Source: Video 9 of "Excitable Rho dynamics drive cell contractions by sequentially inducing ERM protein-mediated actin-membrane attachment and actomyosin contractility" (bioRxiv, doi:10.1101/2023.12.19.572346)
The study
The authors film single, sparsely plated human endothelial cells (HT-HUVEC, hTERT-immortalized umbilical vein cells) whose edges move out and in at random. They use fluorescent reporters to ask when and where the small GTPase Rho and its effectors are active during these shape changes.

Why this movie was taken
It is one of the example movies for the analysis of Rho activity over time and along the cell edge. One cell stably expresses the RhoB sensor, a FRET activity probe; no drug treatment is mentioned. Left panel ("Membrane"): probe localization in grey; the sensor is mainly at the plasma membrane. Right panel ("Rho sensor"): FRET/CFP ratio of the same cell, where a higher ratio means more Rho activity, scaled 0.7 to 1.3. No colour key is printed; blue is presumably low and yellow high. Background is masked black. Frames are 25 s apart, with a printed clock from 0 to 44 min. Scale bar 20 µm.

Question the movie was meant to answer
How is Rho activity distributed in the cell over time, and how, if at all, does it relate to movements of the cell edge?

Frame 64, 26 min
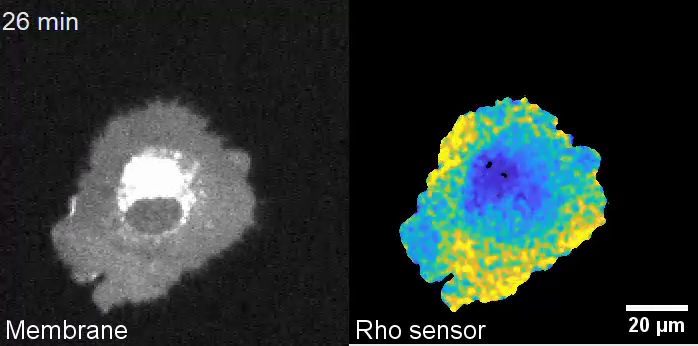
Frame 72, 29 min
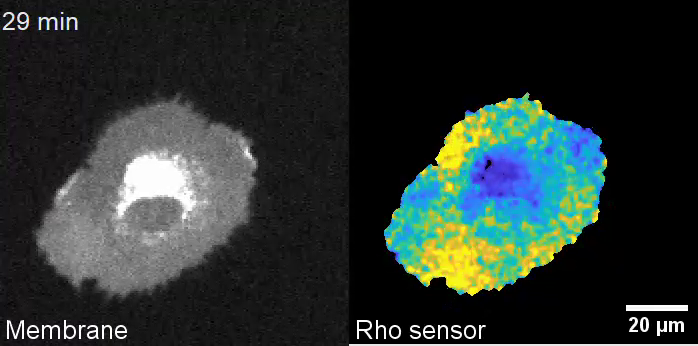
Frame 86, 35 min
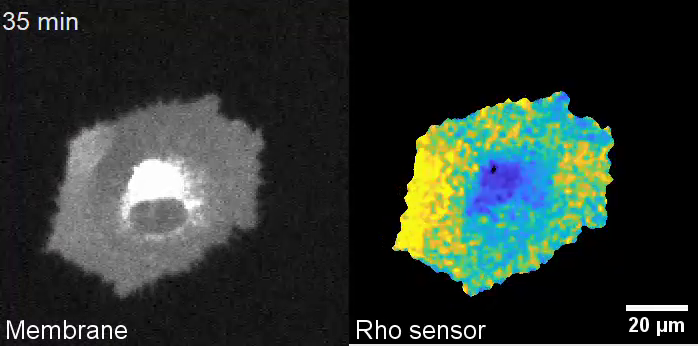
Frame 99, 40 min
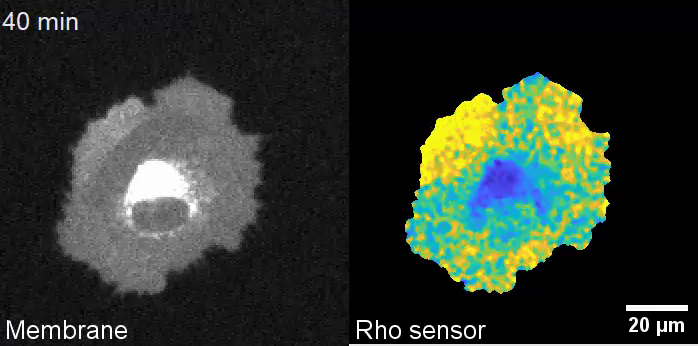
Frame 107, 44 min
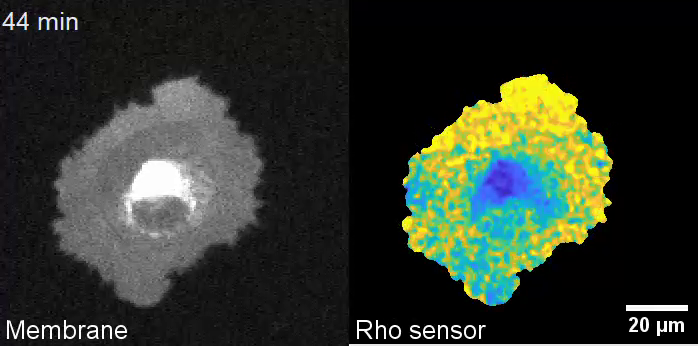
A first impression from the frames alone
New lamella is separated from old lamella by a sharp membrane-signal step that seems to keep the position of the former edge. Seen: the lobe that fills the notch and spreads along the original flank carries more membrane probe than the adjoining older lamella, with a crisp curved border lasting many frames (34-41 min). A similar arc appears at the base of the top lobe at 40-44 min. By eye, the border lies roughly where the flank's edge had stood still until about 31 min. Inference: new lamella may be thicker or folded, may wrap sideways round the old edge, or may be bounded by a persistent actin arc or adhesion belt that limits membrane or probe mixing. A freely diffusing membrane probe should not keep a sharp step for minutes in a flat continuous membrane, so thickness or a barrier is needed.

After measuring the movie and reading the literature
Old rim brightens with new lobe, one cell
In one endothelial cell, as one wave of outgrowth ran along its left flank, the membrane-probe signal rose about one-and-a-half-fold both in the new lobe and in a strip of the older sheet about 3–5 µm wide behind it, so the bright area's inner border on that flank is not the edge the cell had just before growing out; why is untested.

The tests the mechanism needs cannot be run: there is no volume marker, height map, actin or adhesion label, or FRAP, and this is one cell with one flank event. No tool calls remain, so Figs 1, 2 and 4-7 stay unopened.

What is seen. A bright lobe with an inner border forms on the left flank, and fits recover it in 16 of 16 sectors, although it is blurred in 4. The first reader's step is therefore real, but its stated position is not supported on most of the flank. In 10 of 16 sectors the border lies further inside every earlier edge position than its own width, by 2.7-5.2 µm; five rear sectors and -135 degrees are undecided. In 4 of 4 cleanly sampled sectors the old rim itself brightens, from 76-85 to 115-132, while lamella inside the border stays within about 4 units. No step is seen across the old edge.

What goes against a simple account. At the top lobe the border is only 1-3.5 px inside the outline of frames 1-3 in 4 of 4 sectors, so an imprint of that early outline is not excluded there, and at -185 degrees the step is not inside the earliest edge. The border also creeps inward, by up to about 10 px at the far end of the wave. Rho ratio later rises in the same band, is clipped at 1.3, and correlates with brightness at 0.45-0.48. It is nonetheless a poor main cause: at frames 86-90 brightness is 42-60% higher with ratio only 1-2% higher. Brightening follows peak protrusion speed and precedes the FRET rise in 16 of 16 neighbouring sectors, but cross-correlation gives longer lags.

What is inferred. Folding or thickening of the outer sheet as one unit is my best reading, at about 45%. More probe per flat membrane, kept back by a barrier, is about 25%. The boundary structure is a guess.

Repeats: 0 of 5 movies. Videos 4, 7 and 8 are clean; hits in Videos 14 and 5 were set aside by eye. None is a matched wave control.

The paper shows this movie in Fig. 3j as edge velocity and FRET ratio, and I found no mention of a localization border in what I read. The nearest opened paper, PMC7380942, concerns Rho and Rac waves. What remains is a single-cell observation: old rim and new lobe brighten together.

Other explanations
1. Border is the former edge: for the flank excluded where the gap beats the step width (10 of 16 sectors) and by no signal step across the old edge; undecided at -175 to -155 deg. At the top lobe the border is 1-3.5 px from the f1-3 edge, so an imprint of that very early outline is not excluded there. About 5% for the flank.
2. FRET rise in the displayed channel (Video 1's legend names YFP-FRET; Video 9's says only probe localization): a later contribution is likely, since ratio and brightness correlate at 0.45-0.48 and the ratio is clipped; as main cause about 7%, because brightness leads and exceeds it.
3. More probe per flat membrane, by flow or exocytosis, with a barrier: about 25%. The fixed sector gains 4.7x signal for 3.0x area; the source cannot be tested because the perinuclear display is clipped.
4. Overlapping or folded sheet: about 12%. The border drifts inward somewhat, which fits; it forms in place over 2-3 min, which does not.
5. Local lift, focus or illumination: about 6%, no height data.

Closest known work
Nearest opened: PMC7380942 (passages): RhoA/Rac1 waves coupled to protrusion and retraction. Same: travelling GTPase activity with edge cycles. Different: the passages returned show no membrane-signal border. Left as new: one observed flank where old rim and new lobe brighten together with an internal border.
PMC3206032 (passages opened): ventral actin and integrin waves in U2OS; not a membrane-probe border.
Not opened, search hits only: PMC11378911 (published version of the source), PMC4650671, PMC11217499, PMC11802916. Eight searches were run (my first version said nine).

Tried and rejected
Former-edge imprint on the flank. FRET as sole cause. Failed or invalid: first cross-movie scan (filter error); second scan gave no data for Videos 9 and 8 (scale bar misread); valid one is a check, with Video 8's pixel size assumed equal to Video 9's. Onset detection failed at -125 and -115 deg and timing at -175 deg. Whole-cell conservation untestable (clipped display). Corrected from my first version: 'never the edge' and 'nearly fixed' narrowed; 'about 4x' is 4.7x; search count is eight.

